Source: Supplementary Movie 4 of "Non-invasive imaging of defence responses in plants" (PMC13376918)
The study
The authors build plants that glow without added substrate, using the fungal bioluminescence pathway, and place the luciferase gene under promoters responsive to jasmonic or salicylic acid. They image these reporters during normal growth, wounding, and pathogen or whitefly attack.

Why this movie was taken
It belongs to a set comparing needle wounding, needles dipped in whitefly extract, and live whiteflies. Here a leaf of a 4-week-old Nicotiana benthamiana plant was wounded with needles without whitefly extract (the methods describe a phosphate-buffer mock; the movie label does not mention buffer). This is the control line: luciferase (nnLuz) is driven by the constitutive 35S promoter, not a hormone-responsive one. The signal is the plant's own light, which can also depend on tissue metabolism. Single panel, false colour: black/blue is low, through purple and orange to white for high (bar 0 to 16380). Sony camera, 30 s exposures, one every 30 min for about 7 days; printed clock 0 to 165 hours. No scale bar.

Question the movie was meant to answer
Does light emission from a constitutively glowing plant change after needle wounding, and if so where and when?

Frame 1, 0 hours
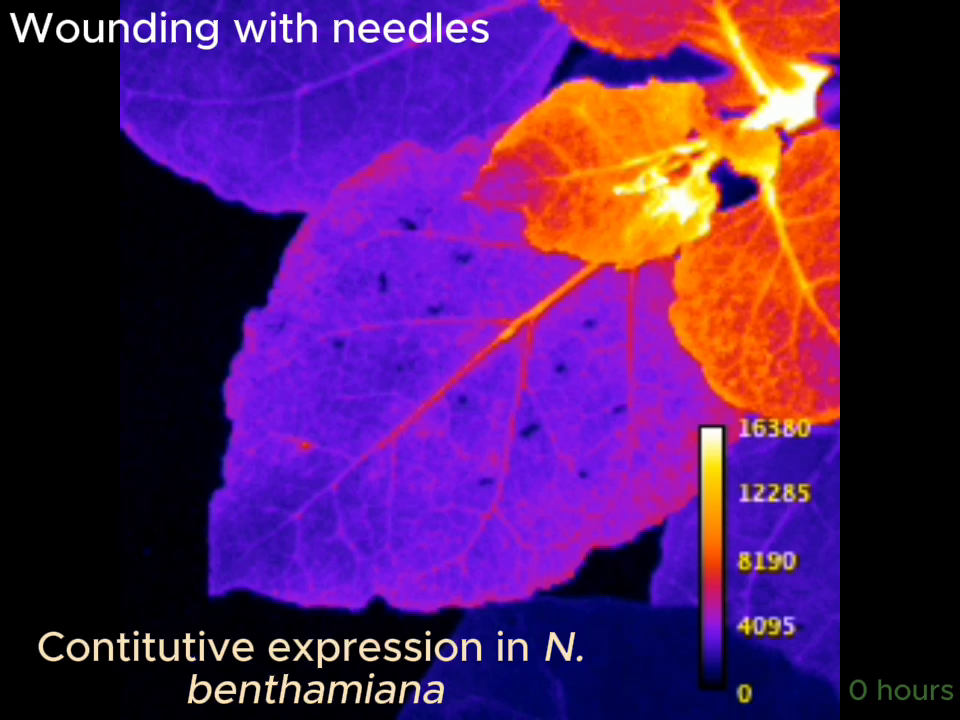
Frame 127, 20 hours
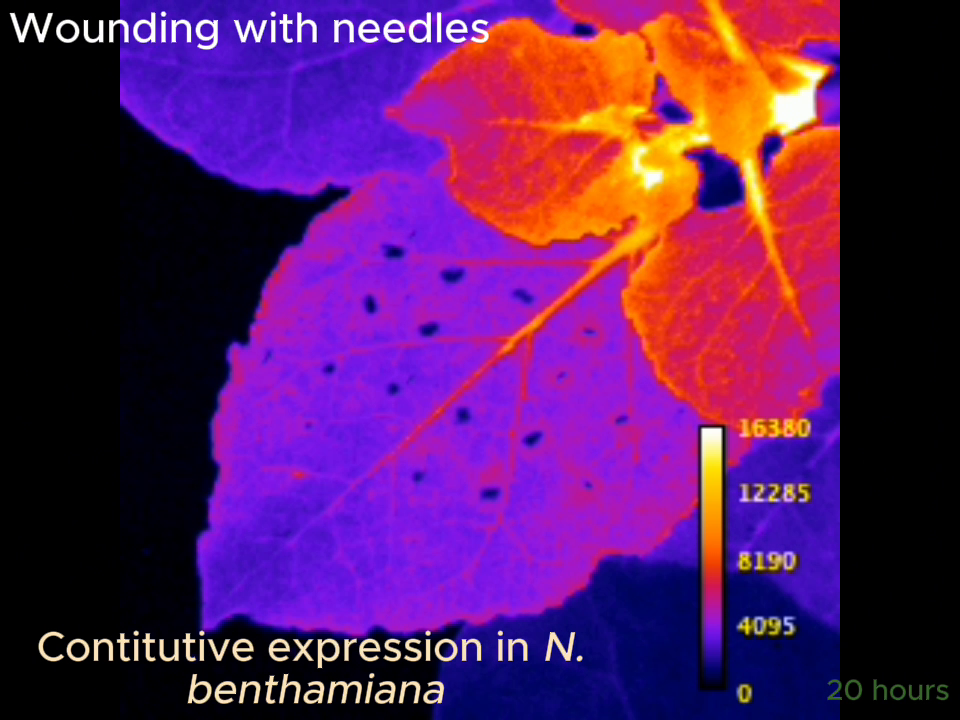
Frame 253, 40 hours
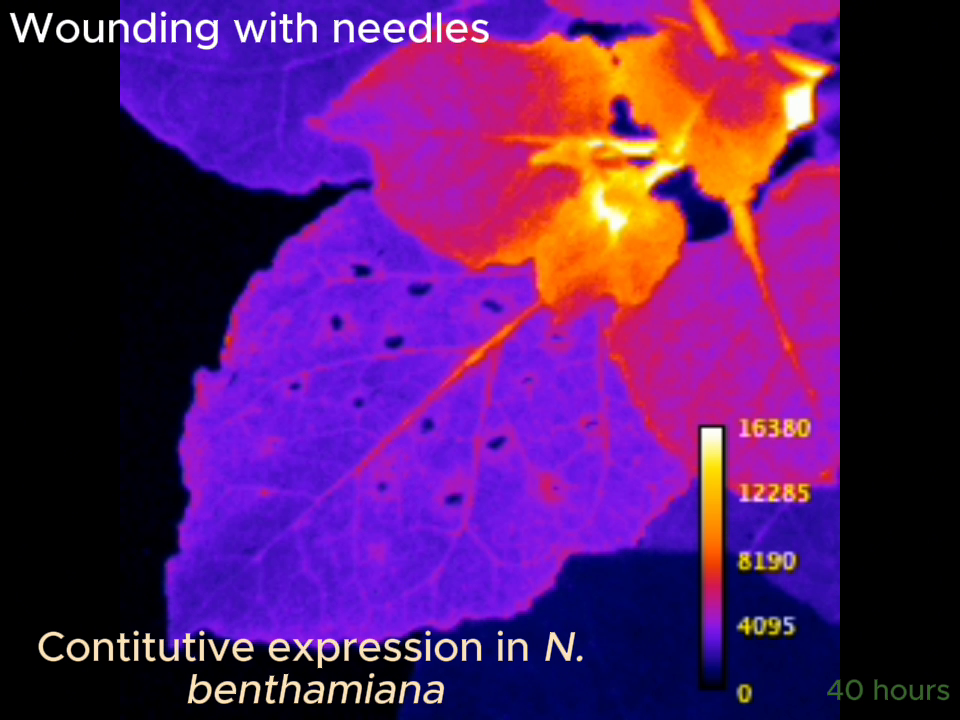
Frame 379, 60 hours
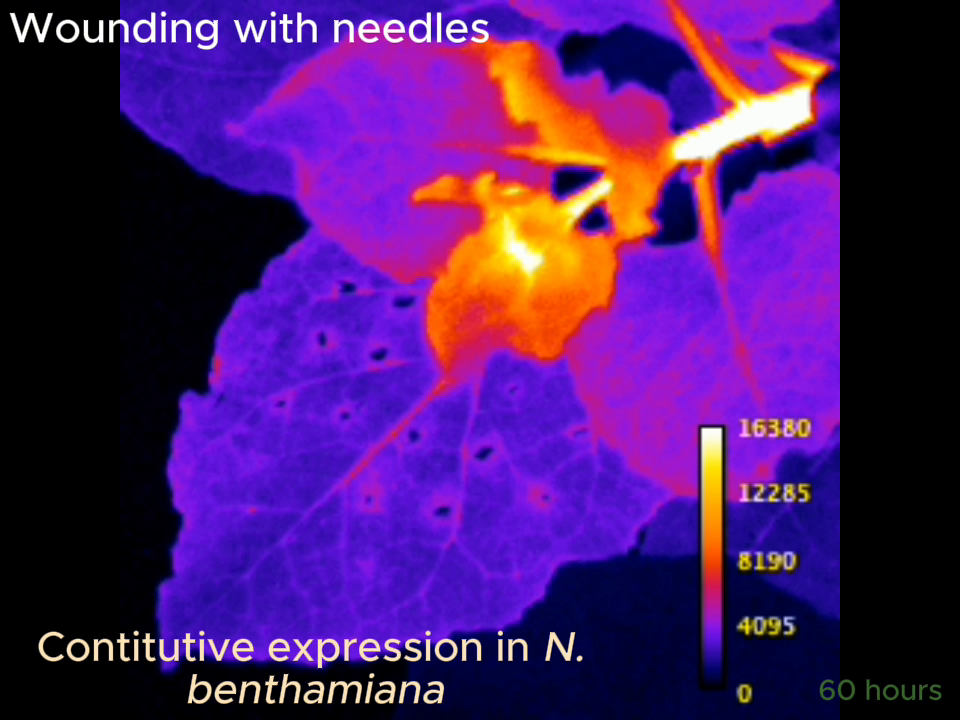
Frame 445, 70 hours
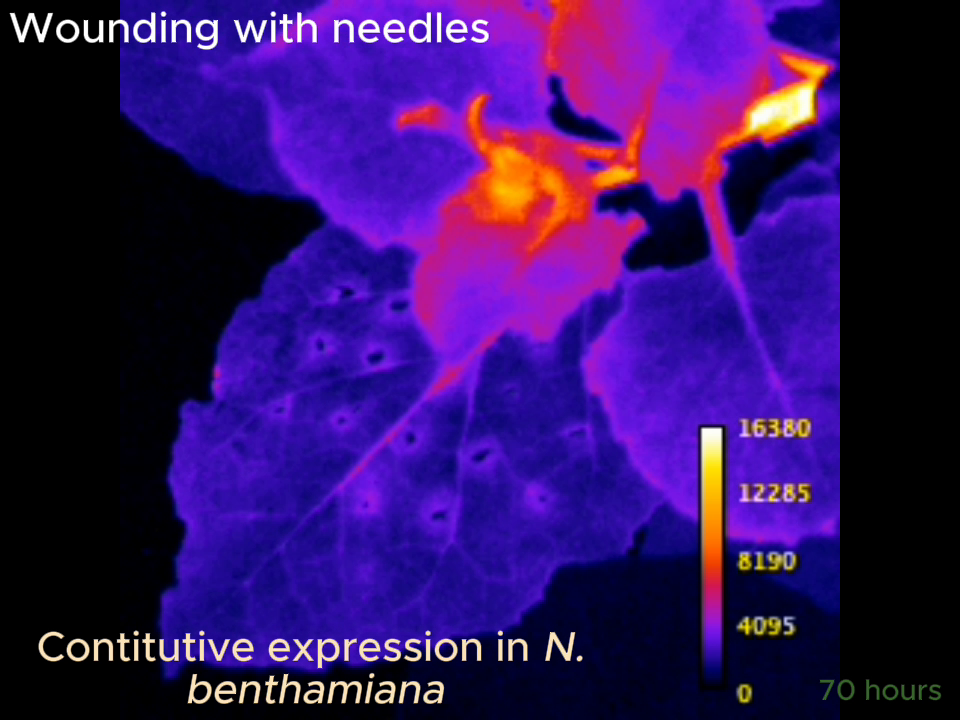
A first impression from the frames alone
Second, delayed dim wave: a disc opens into a ring, recovers from the inside and disappears. Seen: several hours after the first dimming had settled, lamina around three punctures dims again. At the basal puncture (plain near frame 87, a compact dark centre by frame 115) the dim zone becomes a ring that moves outward over hours. The affected cells regain their light, so they were suppressed, not killed. Known: calcium and electrical wound signals cross tissue in seconds to minutes, far faster than this. Inference: a slower agent is acting, such as wound sap or oxidised phenolics spreading, a moving front of oxygen use or acidification, water-soaking that drains, or a relayed cell state that temporarily diverts caffeic acid or NADPH. Recovery from the inside suggests that each cell has a limited suppressed period, or that the agent is depleted behind the front. The background does not predict this, and only some punctures do it.

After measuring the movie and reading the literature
Delayed, reversible dim patches around some leaf punctures
Hours after a glowing leaf was pricked with needles, the living tissue around 3 of the 13 punctures measured dimmed a second time by about a fifth to a quarter and then recovered, and at one of them the dim disc clearly hollowed into a ring before it vanished.

What cannot be settled comes first. There are no reflected-light, oxygen or metabolite images for these hours, so the cause is untested, and diffusion cannot be told from relay.

What is seen is clear. A constantly glowing leaf was pricked with needles. Around 3 of 13 measured punctures the living tissue dimmed a second time, hours after the first dimming had settled, and then recovered. It is visible in unprocessed frames and in tracked crops. Exposures are not blended. Onsets differ: 4.5 h, 5.5-6 h and 8.5 h. Raw light 8-12 pixels from the wound fell 20-25% and returned. All three scored beyond every one of 60 unwounded points. Six of the other ten punctures lie beyond the null's 5th percentile, one beyond its minimum; two of these have tracking jumps and none shows a disc by eye. So weaker forms may exist, and three is a threshold count.

At the basal puncture the disc became a ring, darkest at 18-20 pixels at 11.5-12 h, with brighter tissue inside, and near 22 pixels by about 14-15 h. Its inner tissue was dimmest at 7-11 h, its outer tissue at 12 h. This outward order was measured at 1 of 3. The second puncture has a broken ring by eye but very low average contrast; the third is a crescent with all distances dimmest together. The outward shift is only 3-4 pixels and not smooth. Small cores at two punctures stayed darker.

The only other needle-wounded constitutive plant opened, given whitefly extract, has two clear delayed discs at similar hours but no ring. An unpricked leaf with whiteflies and buffer-infiltrated leaves show none by eye. Bacterial sites darken from about 5-7 h without recovering. Three other needle movies were not opened.

A reversible metabolic change near some wounds is the best reading (inference). Fluid entering and leaving air spaces is the main rival; brighter buffer patches argue against it, by eye only. All sites ended close together, at 13-15.5 h, which argues against a fixed suppressed period in each cell and for a shared cue.

The paper's figure of this leaf shows 0, 20 and 80 h and misses the event; the review reply reports no notable response in this line. Nearest in print is the paper's own bacterial darkening, which does not reverse. No match was found. Because this line is the metabolic control, a local transient loss of light matters when hormone reporters are read near wounds.

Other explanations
1. Fluid entering air spaces around some holes, then draining or drying from the hole outward (oxygen limitation or optics). For: few punctures, patchy and one-sided edges, inner-first recovery at A, near-common ending. Against: onset hours after wounding; buffer-infiltrated patches look brighter at 0 h (by eye, not measured, and fresh wounding acts there too). Needs reflected-light images, which do not exist for these times. About 0.3.
2. Microbes carried in on the needle. For: bacterial infiltration sites darken from about 5-7 h. Against: they do not recover, and a brighter centre fills in rather than opening. About 0.1.
3. Tracking, leaf overlap, colour map or frame blending. Against: seen in unprocessed frames, at three sites, above all 60 null points, raw light falls, no blending. Overlap does inflate A's normalised values. Under 0.03 for the whole effect.
4. Leaf-wide clock or light cue ending the dimming. Compatible with the main reading; the lighting schedule was not found in the passages read.

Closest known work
Nearest opened: PMC13376918 (source): darkening that does not recover at bacterial sites and quick brightening at infiltration sites. New relative to it: a delayed dimming after needle puncture that recovers, with a ring at one or two sites.
PMC10927554 (opened, wound/damage/ring keywords): improved fungal pathway; no dim ring in the passages returned.
Abstracts only: PMC6002245 (wound ultraweak light suppressed without oxygen; different light source), PMC535552 (native leaf luminescence imaging), PMC3610659 (bacteria colonising from wound sites), PMC6872641 and PMC5601289 (wound agents carried in xylem).
No match found, but the search covers only titles and abstracts of open papers.

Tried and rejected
Whole-leaf flow registration drifted in early frames, so punctures were tracked by patches with an affine consensus. Points O, Q, G and I were not usable punctures and were dropped. First Movie 5 run returned nothing; the second picked up text and veins; peak detection found the punctures but also veins and leaf edges, so it gives no denominator. Part of C's printed profile after 11 h was cut off; C's later course rests on checks. Growth-law fit not attempted: too few radii. Buffer-patch brightness was judged by eye only. Frame blending rejected.

